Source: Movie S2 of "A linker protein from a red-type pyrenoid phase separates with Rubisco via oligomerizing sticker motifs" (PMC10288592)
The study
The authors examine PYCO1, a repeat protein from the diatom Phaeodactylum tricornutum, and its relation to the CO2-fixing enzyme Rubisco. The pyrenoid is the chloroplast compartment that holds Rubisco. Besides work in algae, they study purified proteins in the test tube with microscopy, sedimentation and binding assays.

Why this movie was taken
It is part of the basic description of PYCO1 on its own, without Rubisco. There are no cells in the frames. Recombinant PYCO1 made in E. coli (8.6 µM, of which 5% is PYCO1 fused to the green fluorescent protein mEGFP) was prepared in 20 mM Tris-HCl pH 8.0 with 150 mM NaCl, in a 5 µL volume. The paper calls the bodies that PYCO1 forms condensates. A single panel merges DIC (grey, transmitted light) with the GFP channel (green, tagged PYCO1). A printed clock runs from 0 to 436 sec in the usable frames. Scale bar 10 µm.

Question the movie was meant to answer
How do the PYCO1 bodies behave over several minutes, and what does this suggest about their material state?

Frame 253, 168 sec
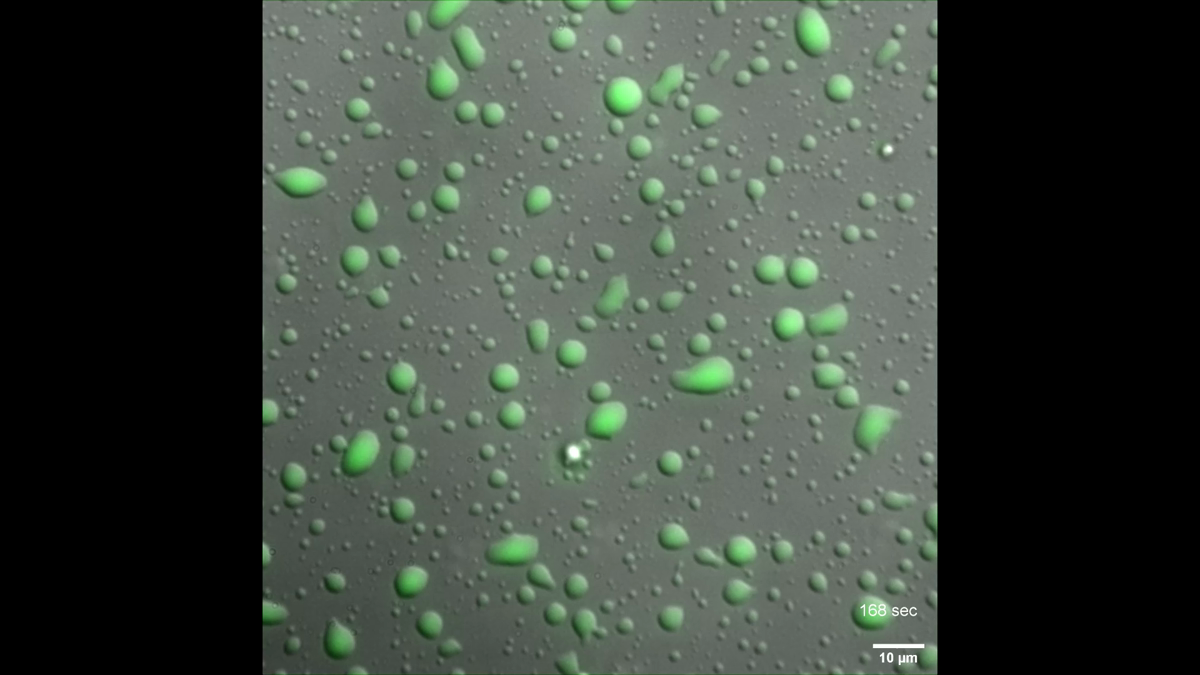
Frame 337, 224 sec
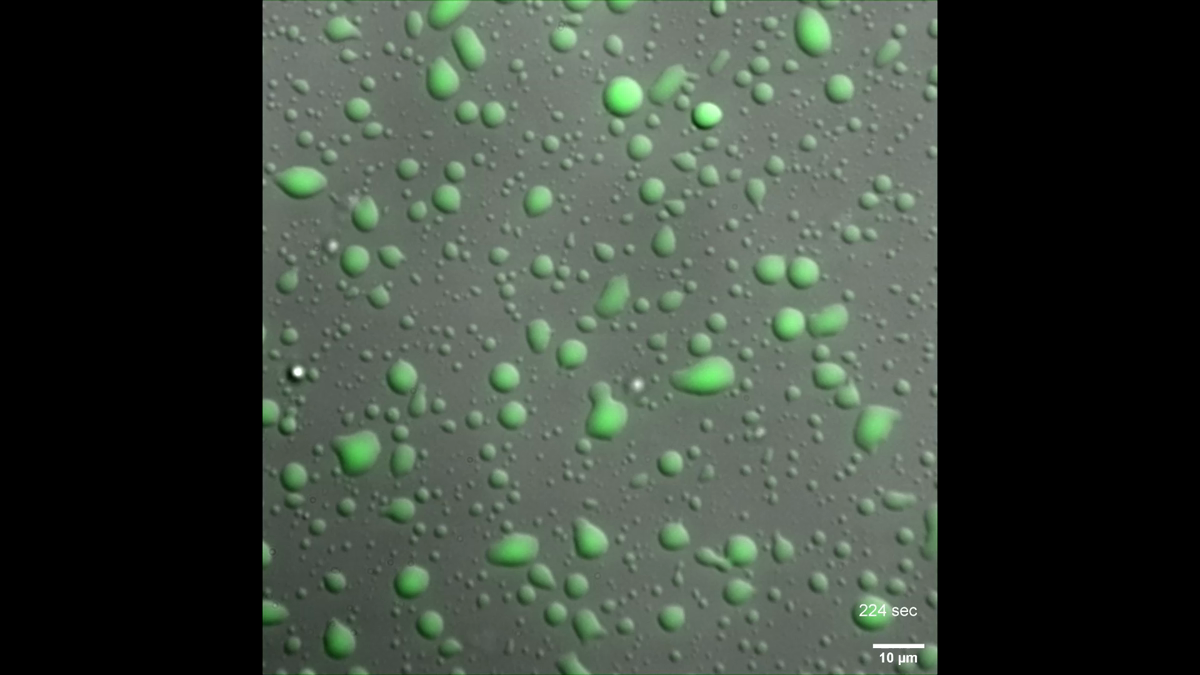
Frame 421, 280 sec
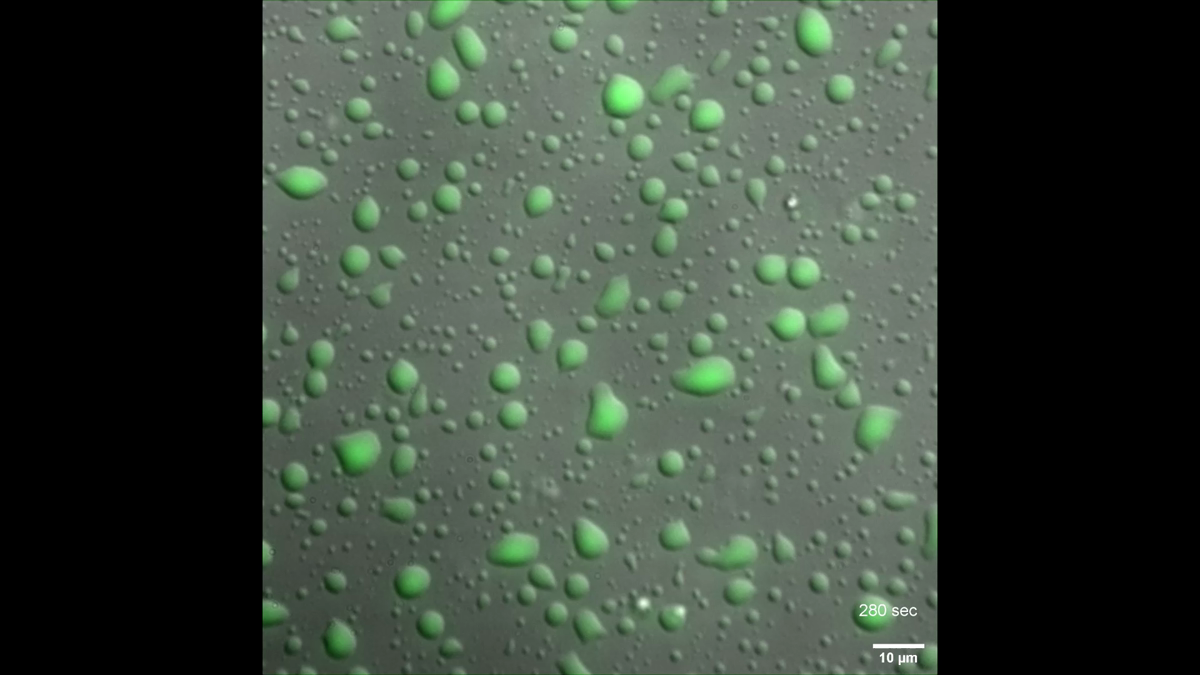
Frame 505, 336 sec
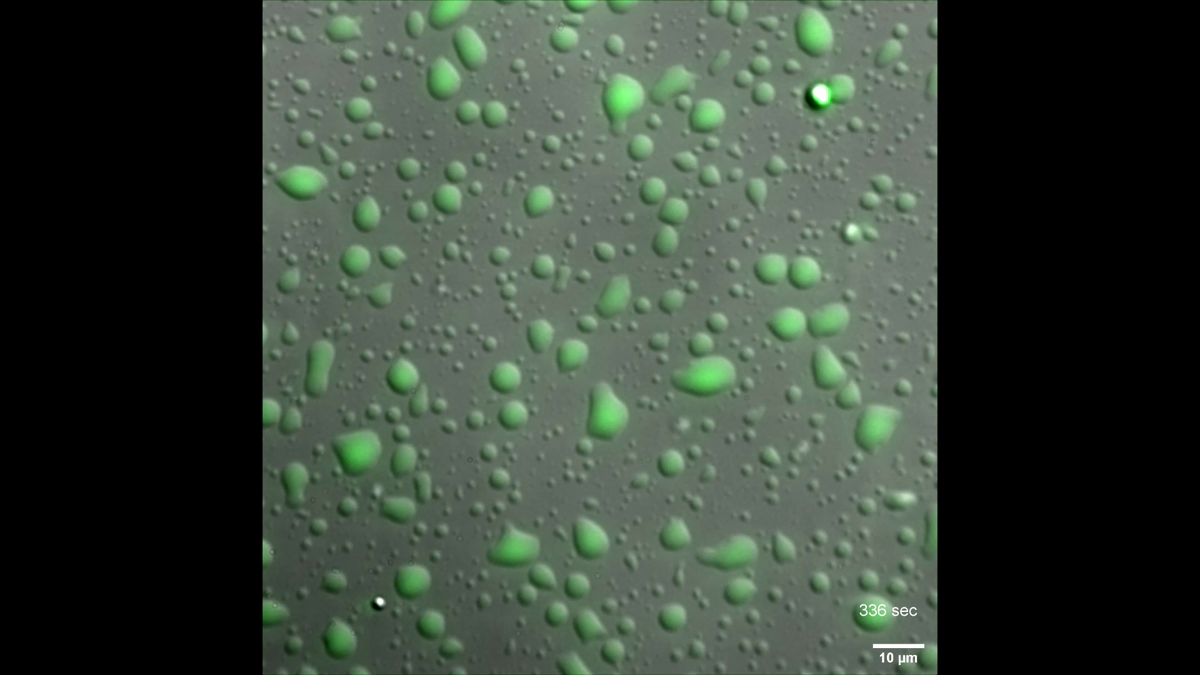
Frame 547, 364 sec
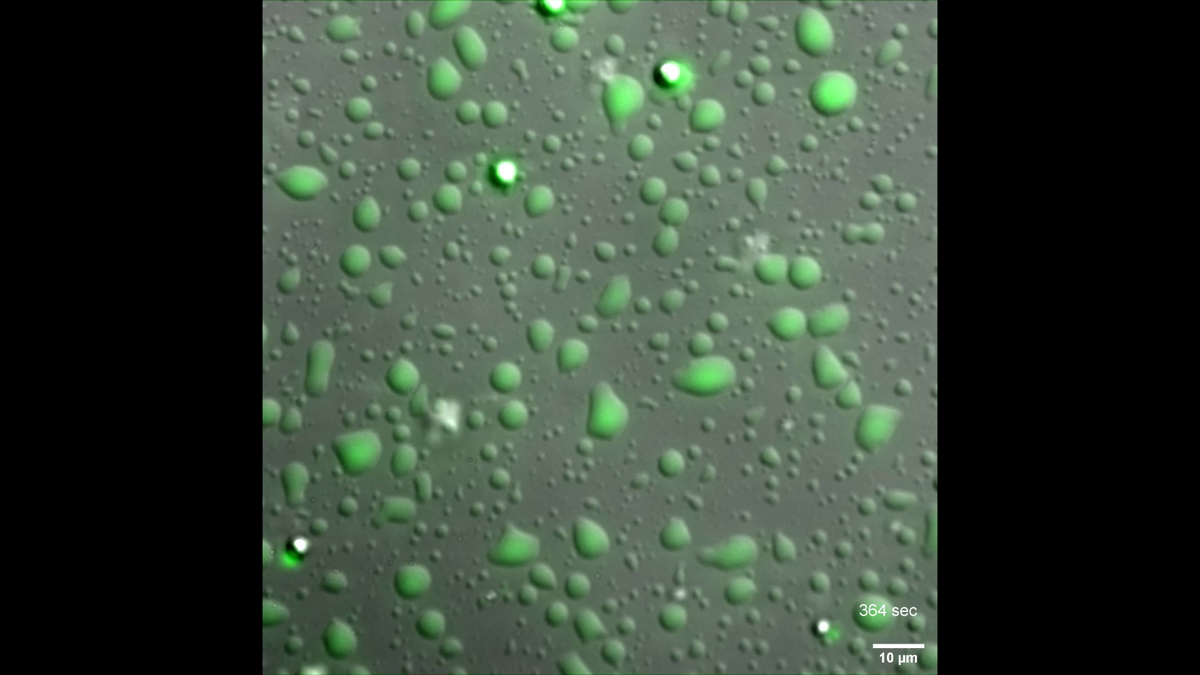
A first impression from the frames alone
Close settled neighbours stay separate for minutes while newcomers fuse within seconds. Frames: the right-hand pair stays separate from about 120 to 436 sec, although its gap narrows. Just below, a droplet landing at about 72-84 sec between a round condensate and an oval merged only with the oval, and the round one still looks separate at the end. A small upper-left pair also stays apart from about 160 sec. Meanwhile new droplets fuse with settled bodies within about 4 sec, even at 432-436 sec. Inference: the dense phase is fusible, so the barrier is probably local: a sub-resolution gap between pinned edges, a trapped buffer film, charge repulsion, or an aged skin on some bodies. Fast fusion of newcomers with old bodies makes a general skin less likely.

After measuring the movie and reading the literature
Neighbouring protein droplets wait variably before fusing
In 13 hand-followed pairs of neighbouring diatom-protein droplets on a glass slide, 8 fused after waits from a few seconds to minutes and 5 had not fused when filming ended, but the movie cannot show whether the waiting drops truly touch.

What this movie cannot show comes first: whether waiting drops touch. Every attempt to measure the gap failed its own check or gave impossible values.

PYCO1 drops rain onto a slide, flatten and hardly move. The first reader's three examples hold: the right pair stays two bodies from about 120 to 436 s, the upper-left pair from 132 s, and a drop landing between a round body and an oval joins only the oval.

The contrast drawn from them does not hold. I followed 13 neighbouring pairs by eye; 8 fused and 5 did not. In 10, one partner was seen landing, and 5 of those 10 never fused, including both persistent round pairs. Only one fused within a single 4 s step; others took roughly 8 to 28 s. Three pairs fused with no drop seen landing on them, two of them after minutes side by side, at 384-388 and 412-416 s. These were chosen because they fused, so they show that it happens, not how often. Necks then broadened in about 8-20 s. Fusion of bodies minutes old argues against a general skin.

A brightness saddle between bodies, checked on pairs that fuse, gives some guidance. The five unfused pairs ended at 0.31-0.51; four fused pairs read about 0.9 or more. Two other fused pairs read lower, and one visible narrow neck read only 0.70-0.77, so the measure misses fine bridges. In the two long-wait pairs the saddle rose for minutes, to 0.61 and 0.71, before a neck appeared. That is what slow spreading across a closing gap would do. Against this, two quicker pairs fused from 0.45-0.52, no different from those that never did, and haze raises late values.

The plainest reading is therefore geometry: drops stuck to the slide, their edges pinned a little apart, fusing when spreading or a new arrival closes the gap. That cause is inferred. A film or charge barrier in true contact remains possible. In Fig. S2G two neighbouring pairs appear joined after dilution to 30 mM salt, weak evidence against charge because the drops were dissolving. Interference reflection imaging, or pushing pairs together with tweezers, would decide.

The paper uses the movie as evidence of liquidity. Fig. 2E crops one event and includes, unremarked, a neighbour still separate at 260 s. The nearest work I opened simulates sticker-spacer condensates that touch without merging. What remains new is small: variable waits in 13 hand-followed PYCO1 pairs from one movie, a caution for reading material state from fusion times.

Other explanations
1. True contact with a buffer film or charge barrier and random rupture. For: similar-looking pairs wait from 4 s to over 300 s; two quicker pairs fused from saddles like the unfused ones; straightened edge. Against: contact unproven; the slow saddle rise before 2 long-wait fusions fits closing gaps; 150 mM salt screens charge to below about 1 nm (established); in Fig. S2G two adjacent pairs appear joined by 100 s after dilution to 30 mM NaCl, though the drops are then dissolving, so this is weak. About 20%.
2. Aged skin or gel. For: FRAP recovers to about 0.7 at 60 s. Against: bodies minutes old fuse at 384-388 and 412-416 s and accept newcomers. About 3%.
3. Already bridged but too viscous to relax. For: the saddle can miss a narrow neck (small-drop pair 0.70-0.77 after its neck). Against: visible necks broaden in about 8-20 s. About 2%.
4. Display artefact. Haze, shadow and repeated frames limit gap measurement, but fused and unfused pairs lie in the same frames.

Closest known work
Nearest opened: PMC11788481 (passages), simulations of sticker-spacer condensates that touch but do not merge; says most experiments show many droplets that rarely coalesce. Same: sticker-type drops failing to merge. Differs: simulation, arrest by bond lifetime, no slide-attached drops.
Source PMC10288592 (passages opened): same movie; waits and unfused pairs not analysed.
PMC11053090 (passages): condensate surface charge; higher zeta potential could stabilise against fusion. Differs: other condensates, no pair timing.
Listing only: PMC8758715, interfacial clusters; PMC8924231, ageing against coalescence; PMC11919390, condensate contact angles; PMC6265248, EPYC1-Rubisco droplets; PMC10439220, millimetre drops draining a lubricant film.
Left as new: only the variable waits of 13 hand-followed PYCO1 pairs in one movie.

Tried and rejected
Green half-depth width: undefined in most frames. Outer-edge superposition: implausible 2-4 um gaps, peak-finder failure for left-lower. DIC edge positions: same answer before the drop landed. Radial spreading: scattered. The sustained 0.85 rule in a check: found 3 joined times correctly (392, 408, 352 s), gave a wrong one for top-right (24 s) and missed three visible fusions. Census kept only as a rough bound; two versions gave no result. Newcomer/settled split rejected (5 of 10).

